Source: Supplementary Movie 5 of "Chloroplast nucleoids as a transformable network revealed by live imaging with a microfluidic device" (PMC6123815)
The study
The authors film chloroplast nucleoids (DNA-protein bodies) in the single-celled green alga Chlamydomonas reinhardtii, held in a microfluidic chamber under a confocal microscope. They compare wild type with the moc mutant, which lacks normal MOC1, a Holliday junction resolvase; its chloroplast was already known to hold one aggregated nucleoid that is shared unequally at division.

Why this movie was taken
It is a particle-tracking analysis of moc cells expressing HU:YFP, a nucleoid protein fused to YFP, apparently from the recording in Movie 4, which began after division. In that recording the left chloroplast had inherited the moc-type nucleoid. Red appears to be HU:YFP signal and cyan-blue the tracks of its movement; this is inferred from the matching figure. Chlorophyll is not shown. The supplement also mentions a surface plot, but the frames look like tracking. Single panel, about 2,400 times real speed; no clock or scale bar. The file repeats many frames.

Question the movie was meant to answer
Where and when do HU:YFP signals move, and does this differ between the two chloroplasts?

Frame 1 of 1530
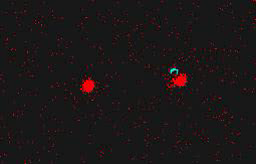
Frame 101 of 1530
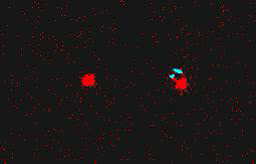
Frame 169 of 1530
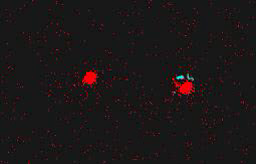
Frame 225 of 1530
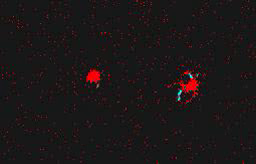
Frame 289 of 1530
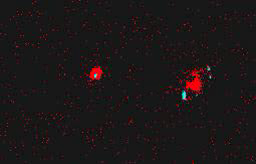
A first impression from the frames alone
A weak HU:YFP halo builds up in one chloroplast only, then condenses into the nucleoid. Seen: both cores look alike in size at frame 1. Only the right one gains weak surrounding signal and many short tracks (clear by 219-289). The signal condenses into particles (393-568), fuses into a spindle (655-699) and ends as a larger oval (1045). Background: the left chloroplast was reported to have inherited the moc-type nucleoid. Inference: the chloroplast that did not inherit that nucleoid may be rebuilding one from thinly spread DNA, as HU binds it and it compacts. If so, the single moc clump would be re-formed in each generation and not only passed on. Signal rising into the focal plane or new HU import without new DNA would also fit.

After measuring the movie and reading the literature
Growing chloroplast DNA body gains a halo, then condenses
In one filmed pair of mutant algal chloroplasts, the one reported not to have inherited the main DNA body surrounds its own smaller one with faint loops and specks of DNA-binding protein that later condense into it; the authors already reported this, and whether new DNA is made there is not shown by the movie.

The observation is real, in the one sister pair filmed at this stage. Movie 5 shows only thresholded red with tracks over it, so I measured the same recording in Movie 4, which is unsaturated and runs almost frame for frame with it. Around the right nucleoid the faint HU:YFP signal more than doubles while the bright core stays flat (dim 3.7k to 8.4k, core 8.8k to 8.6k, frames 1-301). Then the order reverses: dim signal falls to 2.9k and the core climbs to 16.0k, through a spindle to an oval. Over frames 1-661 the right total rises 63%, the left 6%, which makes bleaching or gain changes a poor explanation.

The reader's account needs three changes. A weak halo is there at frame 1. The right chloroplast already holds a nucleoid of about 78% of the left one, so this is growth, not re-formation. And the left is not silent: a satellite particle forms below it later and appears to merge, with a step of about 12%. That qualifies the paper's statement that the event is specific to the minor nucleoid.

What is untested is the cause. There is no DNA dye, no z-sum and no second pair. Gathering of HU on loosely packed DNA, then compaction, is my best reading, but import of HU without new DNA fits the pixels as well, and signal entering the imaged depth is possible; the total falls about 10% after its peak. EdU data are from fixed cells. Growth from no visible nucleoid is seen in Movie 3, one cell, without this halo sequence. Fig. 1l shows faint specks in the half without the main nucleoid, so some may be inherited.

The source paper reports the essentials: loops and particles around the minor nucleoid, their absorption, its growth, the tracks and kymograph, and undetectable inherited DNA as template. Supplementary Fig. 2 draws the same model. The finding is not new.

One weak residue remains. At frames 221-281 the loops surround two chlorophyll-poor spots (rim coverage 53-100%, controls 24-32%). Outside that window the match is mostly no better than controls, and the upper spot is often not found. The left nucleoid has a similar spot without a ring. It is one cell in a compressed file; raw two-channel stacks with a Rubisco or starch marker in more pairs would decide. I did not find it in the source paper or in the abstracts searched, a search limited to open papers.

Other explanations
1. HU:YFP import or binding to existing DNA without replication, about 20% as main cause: fits every pixel here; only the fixed-cell EdU data speak against it. 2. Signal moving into the imaged depth as the right chloroplast reshapes (chlorophyll area 6513 -> 8284 px), about 10% as main cause: Methods say Z-stacks were taken, not whether the movie is a projection; the later 10% fall in total fits it, the ordered uptake into the core does not need it. 3. Bleaching, gain or display artefact, below 3%: the left nucleoid is an internal control, and Movie 4 and Fig. 3c show the shapes in unthresholded signal. 4. Tracker false positives: cyan marks come and go, but the halo in Movie 4 does not depend on them. 5. Halo shape set by chlorophyll-poor bodies beside the core: concerns shape, not amount; see novel_case.

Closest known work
Nearest opened: PMC6123815 (the source): same event, same reading; left over here are only the summed intensities, the late left satellite, and the possible holes inside the loops. PMC13108849 (opened, one passage): review citing nucleoid dispersal and MOC1; nothing on regrowth there. PMC4154389 (opened, passages): plastid nucleoid review, background on HU-like proteins. PMC3524116 (opened, word search): a pyrenoid-localizing DNA endonuclease; no match for nucleoid, so no test of the loop idea. PMC7283360 (abstract opening only): bacterial HU gives a dense core with less condensed domains; bacteria, no regrowth filmed. PMC3613479 (chloroplast DNA replication and redox state) could not be opened. The original moc and MOC1 papers did not come up and were not read.

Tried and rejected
Amounts from Movie 5: rejected, thresholded and masked by cyan. Finding repeated frames by difference: failed, codec noise makes every frame differ. First hole test, one minimum per window and no bleed correction: mixed, including windows where the ring did not beat its controls; replaced by a check, with the left-side control and chroma simulation in a check. Halo search in Movie 3: the annulus around the new nucleoid stays at -0.7 to 1.9, with background and the neighbour in it; no halo sequence claimed. The lone particle between the cells (main frame 568 on) is marked in Fig. 3c and was not pursued.

